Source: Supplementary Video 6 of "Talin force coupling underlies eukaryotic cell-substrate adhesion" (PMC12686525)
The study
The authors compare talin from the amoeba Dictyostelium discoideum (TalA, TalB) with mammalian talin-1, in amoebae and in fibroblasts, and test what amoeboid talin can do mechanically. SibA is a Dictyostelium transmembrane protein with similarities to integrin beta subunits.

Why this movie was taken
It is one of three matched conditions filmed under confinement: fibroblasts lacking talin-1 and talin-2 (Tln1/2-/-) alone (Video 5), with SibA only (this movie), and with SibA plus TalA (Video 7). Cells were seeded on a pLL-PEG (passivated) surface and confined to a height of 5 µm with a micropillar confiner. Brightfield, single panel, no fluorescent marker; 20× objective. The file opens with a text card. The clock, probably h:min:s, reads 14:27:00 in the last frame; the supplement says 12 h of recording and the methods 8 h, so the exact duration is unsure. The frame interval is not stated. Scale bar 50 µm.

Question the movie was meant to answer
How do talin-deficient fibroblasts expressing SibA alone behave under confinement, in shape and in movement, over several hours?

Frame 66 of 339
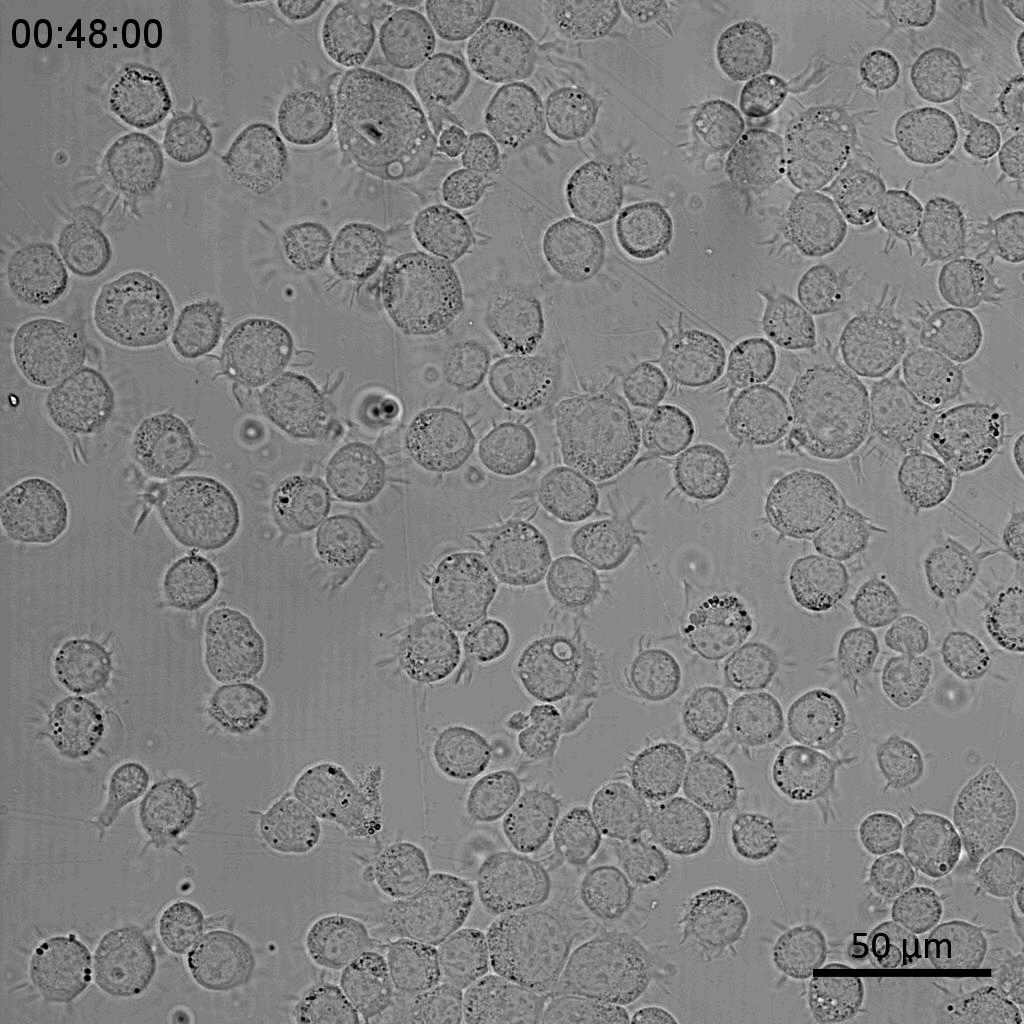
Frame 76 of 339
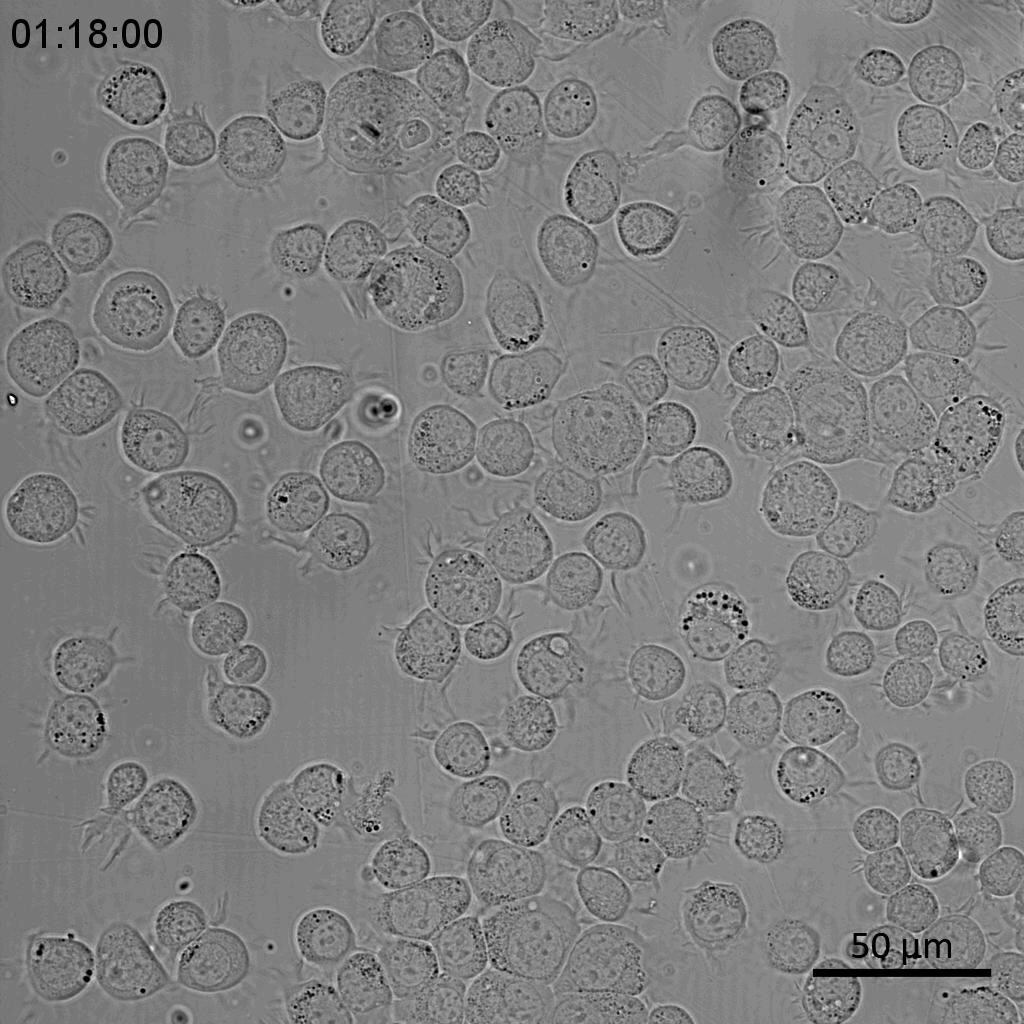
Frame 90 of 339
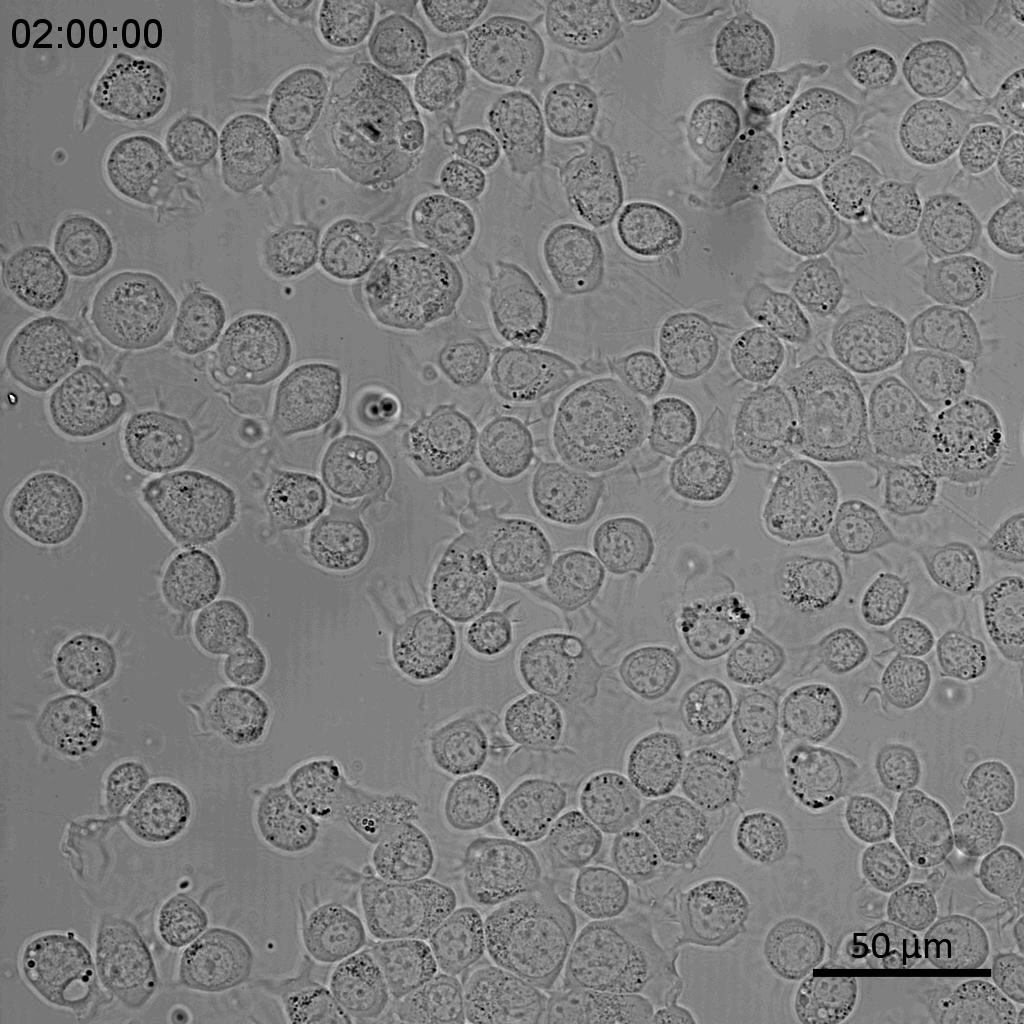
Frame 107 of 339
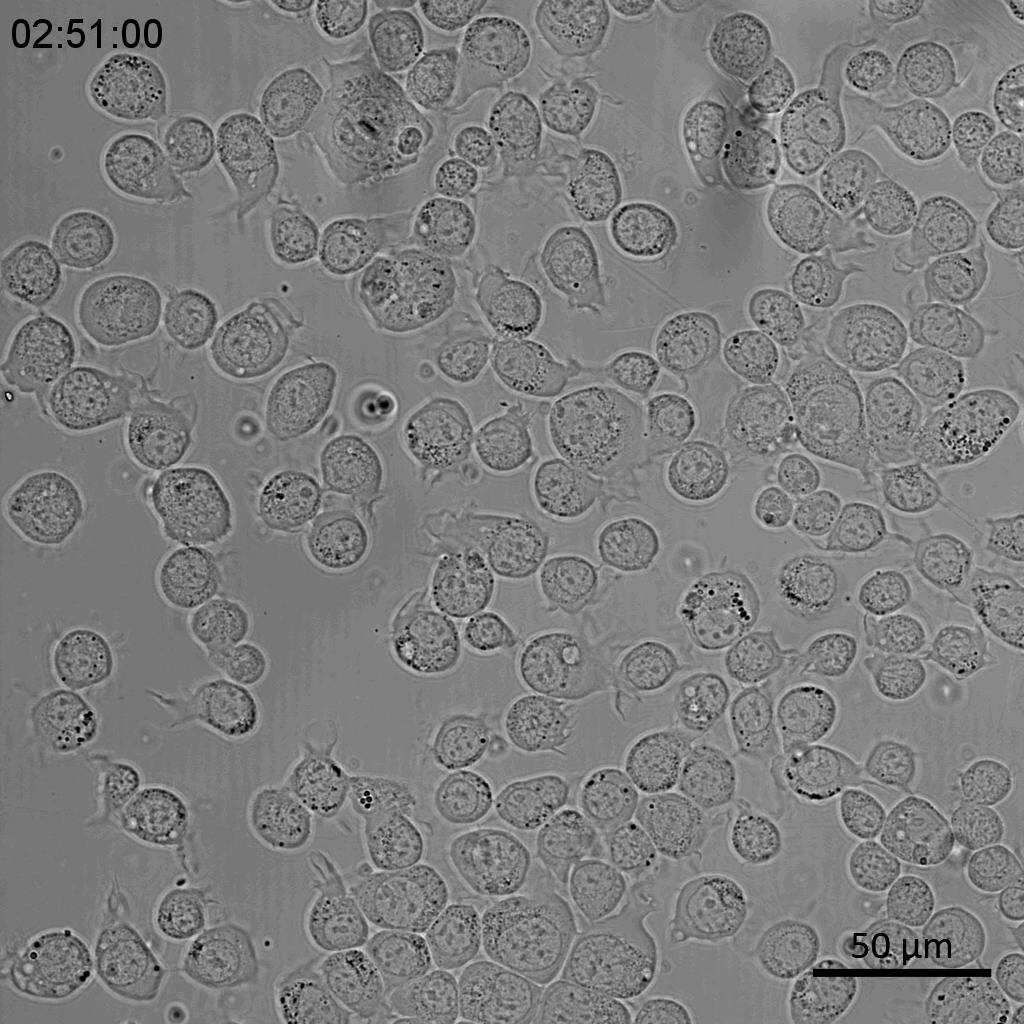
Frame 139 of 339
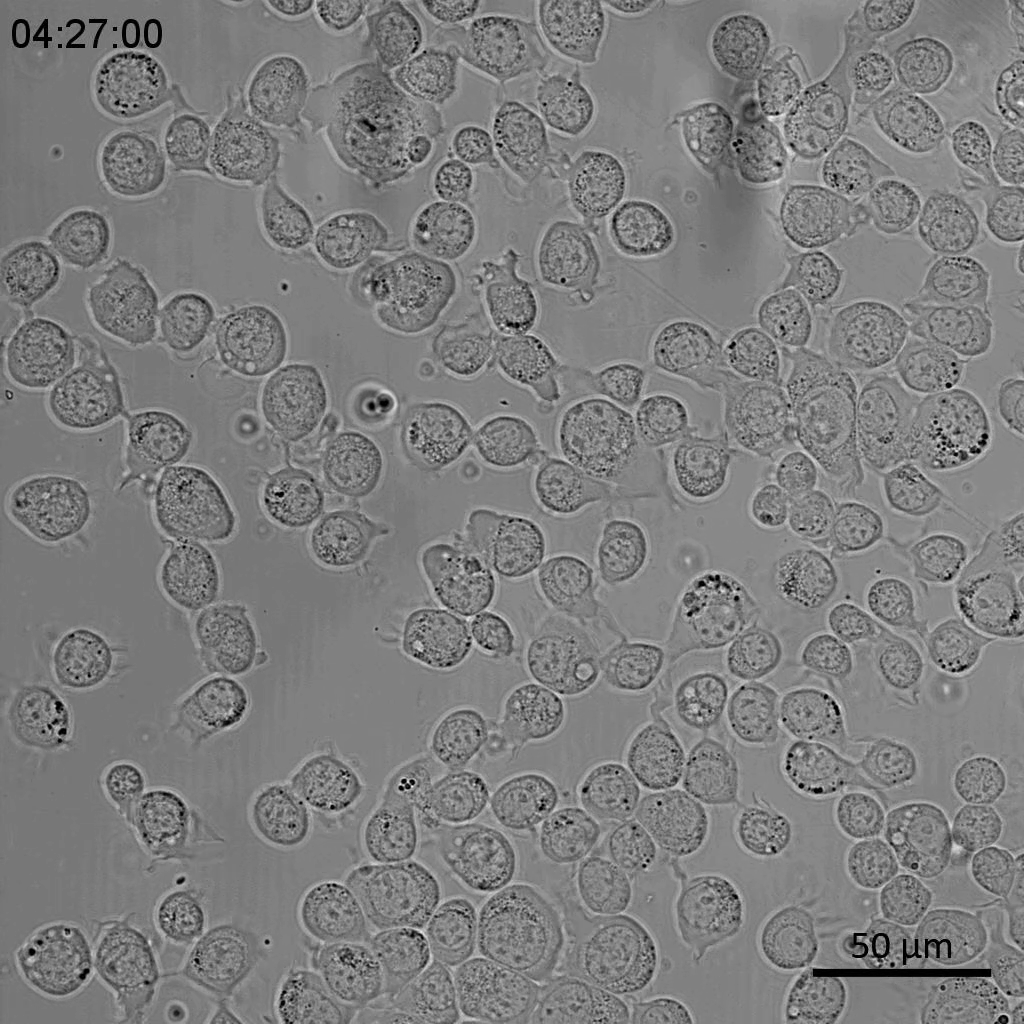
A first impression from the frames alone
Sisters from three of four probable divisions rejoin, from about three to more than nine hours after furrowing. Furrows close within minutes, but sister outlines merge by about 4:00, 7:03 and 11:45. Furrow ingression therefore works without talin, while the separation often fails. Abscission failure in non-adherent fibroblasts is known (PMC5823655, PMC6702736), so missing adhesion is a sufficient explanation. The unusual part is the spread of delays: a bridge that stays open for nine hours would be very long, so the late case could be fusion or one cell overlying another.

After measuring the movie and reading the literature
Sister cells merge again hours after dividing
In one movie of talin-less fibroblasts squeezed to 5 µm, three of the four divisions seen were undone about 2.5 to 9.3 hours later, when two daughters came back together under a single outline of roughly their combined area.

The deciding tests, dye transfer and membrane or midbody markers, cannot be made on these brightfield movies, and Video 7 could not be scored. What follows is what is seen, then what is inferred.

When an animal cell divides, a furrow pinches it in two, and later the last thin bridge is cut. Fibroblasts usually need adhesion signals for that cut. Here the cells lack talin and are held at 5 µm.

Seen: in the SibA movie I found four divisions, all furrowed by 2:30, and in three of the four two daughters came back under one outline. In the left chain a narrow neck is present by about 1:12, widens from 2:45, and one outline remains by about 4:00. Right of lower centre, a mother furrows at 0:45-0:51; its daughters are tethered for much of the time and become one cell by 7:03, though just before this no neck is clearly resolved. A third mother cleaves into three at 2:06-2:30; two daughters lose their boundary between 11:39 and 11:48 while the third stays apart. Delays are about 2.5-3, 6.2 and 9.3 hours. The fourth pair was still two at about 11:00. Merged area is 0.97-1.07 of the sisters' sum in the first two cases, but 0.80-0.90 in the third, so partial overlap there is not excluded.

Inferred: the last cut failed and the neck reopened. This is well supported for the first case, fairly for the second, and about even for the third, where fusion of separate sisters is a real alternative. Strands do not prove a division bridge, because cells not seen to divide form them too.

Cause is untested. In Video 5, without SibA but also talin-null and confined, 0 of about 6 divisions rejoined, most watched for under five hours. That neither convicts SibA nor supports the reader's view that missing adhesion suffices. In the cited work, detached fibroblasts mostly do not regress, because septin holds the bridge, and mouse fibroblasts suspended up to 12 hours could still finish division, so a nine-hour bridge is not exceptional.

The source paper does not report division in the passages, Fig. 6 and supplement text read; supplementary figure pages were not viewed. The nearest result is close: HeLa cells under 3-7 µm confinement make three or more daughters, some of which re-fuse. What is new is the cell type and three delays: a new case of a known kind.

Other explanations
(a) True re-fusion of fully separated sisters: about 0.35-0.4 for case 3, 0.2 for case 2, 0.05 for case 1. For: abrupt boundary loss, no neck resolved just before; PMC3382600 calls similar events 're-fuse'. Against: sisters adjacent or tethered for hours.
(b) One cell overlying or engulfing the other: about 0.05-0.1. Against: area roughly conserved, no vacuole ring. For: case 3 ends 10-20% smaller, so partial overlap is not excluded.
(c) Tight doublet with a surviving membrane: 0.05-0.1. For: a line lies between the nuclei of case 3 at frames 285-300 and inside case 2 at frame 191. Against: in case 3 it appears not to reach the outline and fades by frames 303-339. No membrane marker.
(d) SibA as the cause: untested. 3 of 4 against 0 of about 6, one movie each, with different crowding and unequal follow-up: only two Video 5 pairs were watched long enough to show a 6 h event, and none clearly long enough for a 9.3 h event.
(e) Strands from ordinary protrusions, not division bridges: real. A pair not seen dividing forms a long strand (frames 311-339) and the merged case 3 cell shows a stalk to a neighbour (frames 325-335). A strand alone does not prove a sister bridge, which weakens case 2.

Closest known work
Nearest: PMC3382600 (opened): HeLa cells confined to 3-7 µm divide into three or more daughters, and some 're-fuse' before the next cycle. Same: confinement, multi-daughter division, re-joining in brightfield. Differs: HeLa, talin presumably present; no tabulated delays in the passages read. What is left as new: talin-null, SibA-expressing fibroblasts, and delays of about 2.5-3, 6.2 and 9.3 h (n=3).
PMC6702736 (opened): detached human BJ fibroblasts halt before abscission; septin at the bridge suppresses regression (ring kept in more than 80% at 42 h); some become binucleate after re-adhesion. Differs: no confinement; regression followed re-adhesion.
PMC5823655 (opened): non-adherent fibroblasts lose midbody proteins after more than 3 h, yet most do not regress and divide after re-adhesion; it cites mouse fibroblasts kept in suspension up to 12 h after karyokinesis that then completed abscission. So a bridge of nine hours is not exceptional.
PMC5058720, PMC9791049 (not opened; search results): integrin adhesion contributes to abscission.

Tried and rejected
Spliced or repeated frames: none in the live part. Complete overlay or engulfment: disfavoured by area, less firmly for case 3. Parentage of case 2: mother seen dividing. A small/large pair at lower left and a strand-linked pair at top centre were checked as extra cases; neither was seen to divide or fully merge. SibA-specific claim: rejected, because Video 5 follow-up is too short and Video 7 was not scored. General claim that missing talin causes it: not kept, because Video 5 (0 of about 6) does not support it.

